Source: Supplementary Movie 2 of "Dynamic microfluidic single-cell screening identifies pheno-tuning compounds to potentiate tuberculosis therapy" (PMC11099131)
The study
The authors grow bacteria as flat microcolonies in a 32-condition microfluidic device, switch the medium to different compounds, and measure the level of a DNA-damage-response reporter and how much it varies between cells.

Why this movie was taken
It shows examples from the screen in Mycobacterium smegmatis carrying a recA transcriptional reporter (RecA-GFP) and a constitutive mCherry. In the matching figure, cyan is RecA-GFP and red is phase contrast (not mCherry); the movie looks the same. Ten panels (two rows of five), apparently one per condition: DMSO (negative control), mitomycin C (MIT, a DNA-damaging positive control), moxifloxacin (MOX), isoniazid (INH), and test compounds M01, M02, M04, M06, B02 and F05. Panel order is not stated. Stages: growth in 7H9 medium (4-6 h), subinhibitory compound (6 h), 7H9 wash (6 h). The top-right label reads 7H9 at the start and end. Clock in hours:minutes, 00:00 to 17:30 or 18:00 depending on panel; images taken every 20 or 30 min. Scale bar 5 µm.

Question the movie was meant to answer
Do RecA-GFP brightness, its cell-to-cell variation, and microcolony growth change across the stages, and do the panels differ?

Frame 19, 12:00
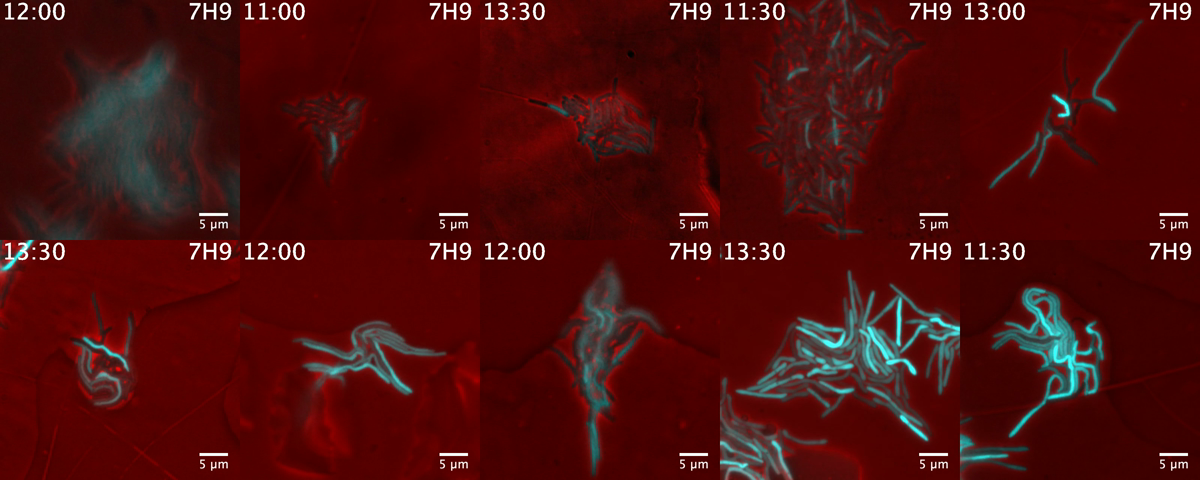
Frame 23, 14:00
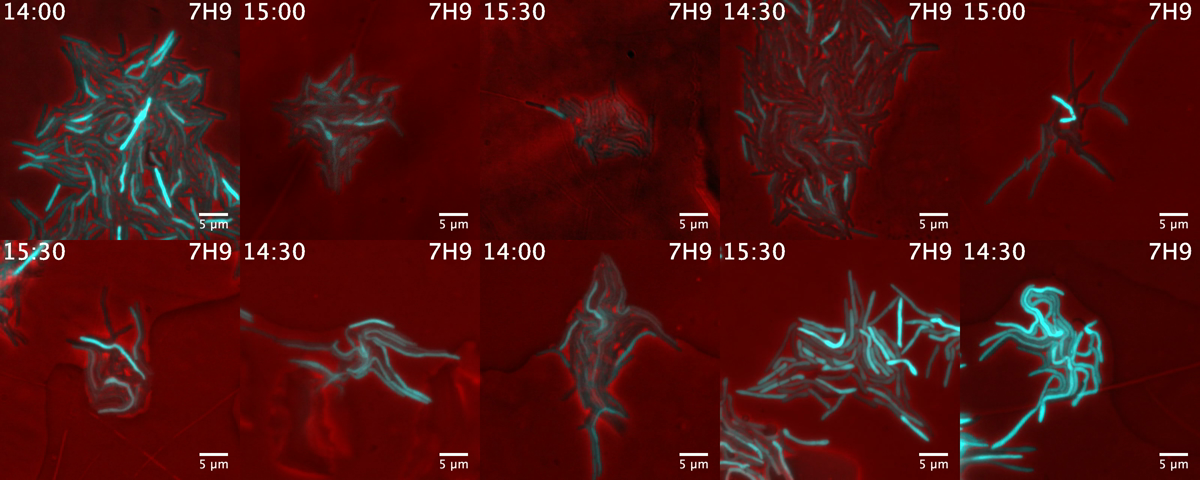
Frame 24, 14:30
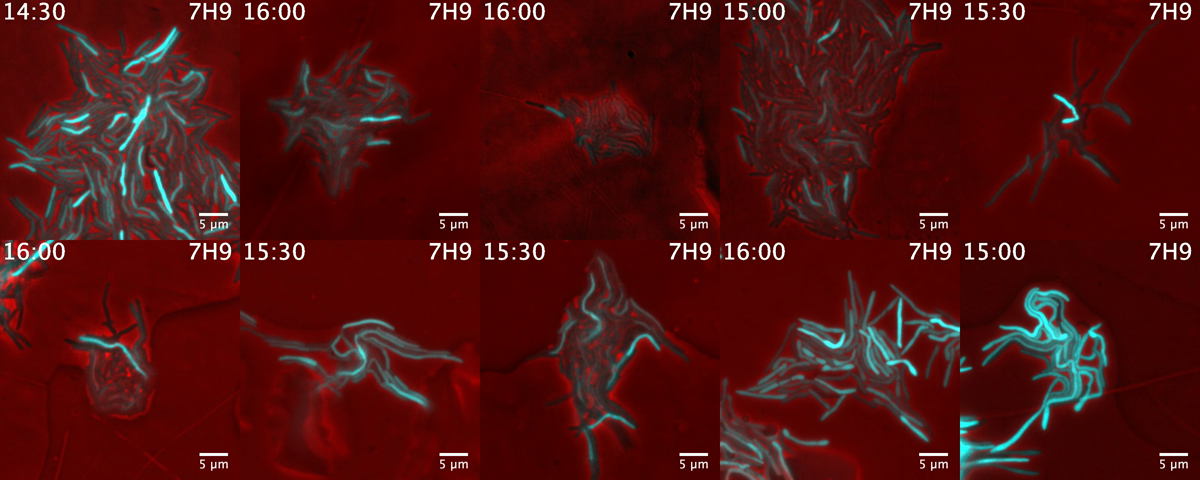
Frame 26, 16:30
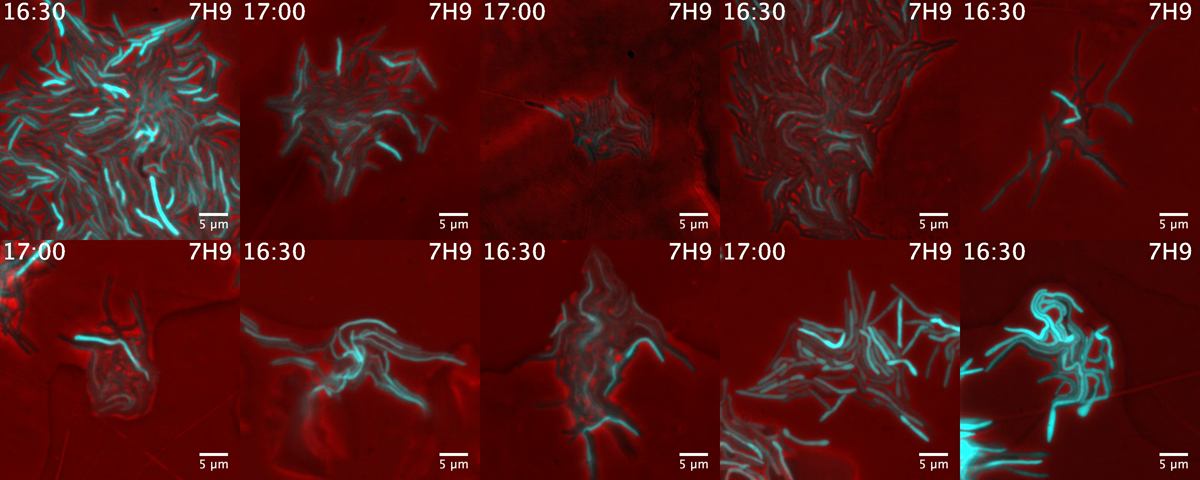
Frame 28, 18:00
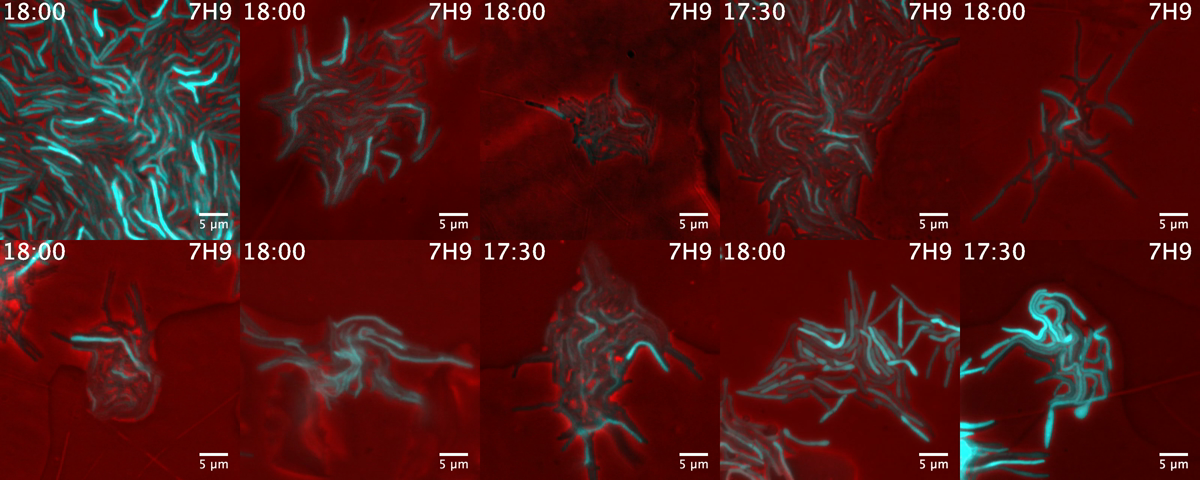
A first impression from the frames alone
Moxifloxacin siblings split into fading and persistently induced cells after washout. Seen: nearly all cells are induced by 09:00. By 12:30, in 7H9, a once-bright lower chain has faded while its outermost cell, a central group and an isolated rod are brighter and remain so for hours. The outline barely expands, so dilution by growth is a weak explanation. Adjacent opposite outcomes argue against bleaching. Inference: the fading cells may have repaired and degraded reporter, or may be dying and leaking; the bright ones may retain breaks and active transcription. Which group survives is unknown, so brightness could predict either survival or death.

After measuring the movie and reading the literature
Bacteria mostly dim together after antibiotic washout
In one colony, 71 of 73 measured pieces of bacteria were losing their DNA-damage signal 3-5.5 hours after moxifloxacin washout, so the cells that looked persistently bright were mostly brighter or later, and the fading chain fell somewhat faster only at first.

Untested first: this movie has no viability dye, mCherry, unexposed control, regrowth or lineage, and no MOX frame between 11:00 and 12:30. It is one colony with parts of its neighbours.

The first reader saw moxifloxacin-treated M. smegmatis split after washout into fading and persistently lit cells. The starting picture is right. RecA-GFP rises in nearly all cells in MOX; at 12:30 a dim lower chain lies beside a saturated outer cell, a bright central group and a bright rod. The colony is then static, so growth does not dilute the reporter.

Lasting divergence is not there. Of 73 segments that kept their signal, 71 decline after 15:00 and 63 keep under 70% of their 12:30 level by 18:00; 3 keep more than 80%. The median late rate is -0.106 per hour, with 54 of 73 within 0.03 of it. Brightness does not predict decay, and rank is mostly kept. Clipping makes the brightest cells look constant.

Some results go the reader's way. Over the whole washout the chain keeps 45-55% (6 segments), the centre 59% (15 segments; p=0.006), and the difference remains without late-peaking segments (p=0.018). It arises early; after 15:00 the regions match (p=0.73). Rates also vary more than fit error. So decay is similar, not identical.

Two minorities are real. Eight of 73 segments peak at 14:00 or later; seven then fall, faster than the others (p=0.018). These are late rather than persistent. Two of 75 segments lose nearly all GFP in one step together with phase density. In the chain, a bright filament seen at 11:00 is gone at 12:30, leaving a phase-pale gap. That loss explains part of the faded look; its surviving cells also dropped in the unseen interval.

The best account is uneven induction, staggered switch-off, then broadly similar decay, with occasional abrupt loss (about 70%). Brightness and timing are seen; transcription, bleaching versus turnover, lysis, repair and fate are inferred or unknown.

The paper shows this colony after washout (Fig. 1c) and mentions high variation under MOX, but quantifies only treatment against pre-treatment. Its Fig. 5g-i treats post-washout RecA and fate in M. tuberculosis with other drugs. In E. coli after ofloxacin, recA-promoter GFP already showed abrupt loss in dying cells and no link between level and survival (PMC6414640). What remains is a small mycobacterial example, unrepeated in Movies 3 and 4, which cannot test it.

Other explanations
1. First reader: faded cells repaired, bright cells retain breaks and transcribe. For: 8 of 73 segments still rise after washout, and the chain fades faster early. Against: rates converge after 15:00, 71 of 73 decline, bright outer cell decays like the chain. No break or fate readout. About 12%.
2. Faded cells dying by slow leakage. For: 2 of 75 segments plus one filament lose everything, so death-like events occur. Against: other segments keep phase density (change within about 0.04) and decay smoothly. Slow leakage without phase change is not excluded. About 10%.
3. Different local washout: residual drug near the centre could prolong accumulation there. For: central cells fade less early. Against: late peakers also lie outside the centre (rod, segment 15). Untested; about 8%.
4. Bleaching as cause of the common decay: compatible with the main account. 150 ms at 50% every 30 min, median loss about 5% per frame. Cannot give late risers or abrupt losses.
5. Focus, lamp or scaling: frame 21 has a 0.92 step that recovers, phase brightness changes at frames 13 and 18, and clipping exists. These do not create the brightness ranks or the phase-confirmed losses.
6. Drift: excluded.

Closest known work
PMC6414640 (opened), nearest: E. coli recA-promoter GFP after ofloxacin removal. Of 25 non-persisters all stopped growing and most abruptly lost fluorescence, apparently losing cytoplasm; recA-promoter level did not separate 5 persisters from non-persisters. Same: reporter type, fluoroquinolone removal, varied induction, abrupt loss. Differs: stationary-phase E. coli, with regrowth.
PMC11099131 (source, opened): Fig. 5g-i gives post-washout RecA and fate in M. tuberculosis with other drugs; it cites an earlier RecA-pulsing study (ref 22) that three searches did not find, so that paper was not opened.
PMC10896071 (opened): P. aeruginosa in levofloxacin, heterogeneous lysis, mostly during treatment.
PMC2994835 (abstract): heterogeneous recA and other LexA-regulated expression in E. coli. PMC7911356 (abstract): moxifloxacin induces recA in M. tuberculosis in bulk.
Left as new: only the washout time course of individual segments in one moxifloxacin-treated M. smegmatis field, with 8 of 73 late peakers.

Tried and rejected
A lasting two-class split along the bright/dim boundary: rejected by rates after 15:00 and by brightness-rate correlation. The mixture fit recovers a synthetic 50:50 split (BIC 205 to 68) and in the data prefers two classes (63 to 39) of 89% and 11%, a small slow/late group, not the chain-versus-rest split. My first statement that all regions fade alike was too broad: the chain-centre test gave p=0.006 over the full washout, so it now applies only after 15:00. A straight-line profile along the chain partly missed the bent cells and was used only for the outer cell. Fixed-threshold area shrank because cells dimmed; replaced. Loss-detector hits at the image edge and scale bar were ignored. Movies 3 and 4 were viewed: other species, drugs and 3-h sampling. The mCherry test cannot be run.

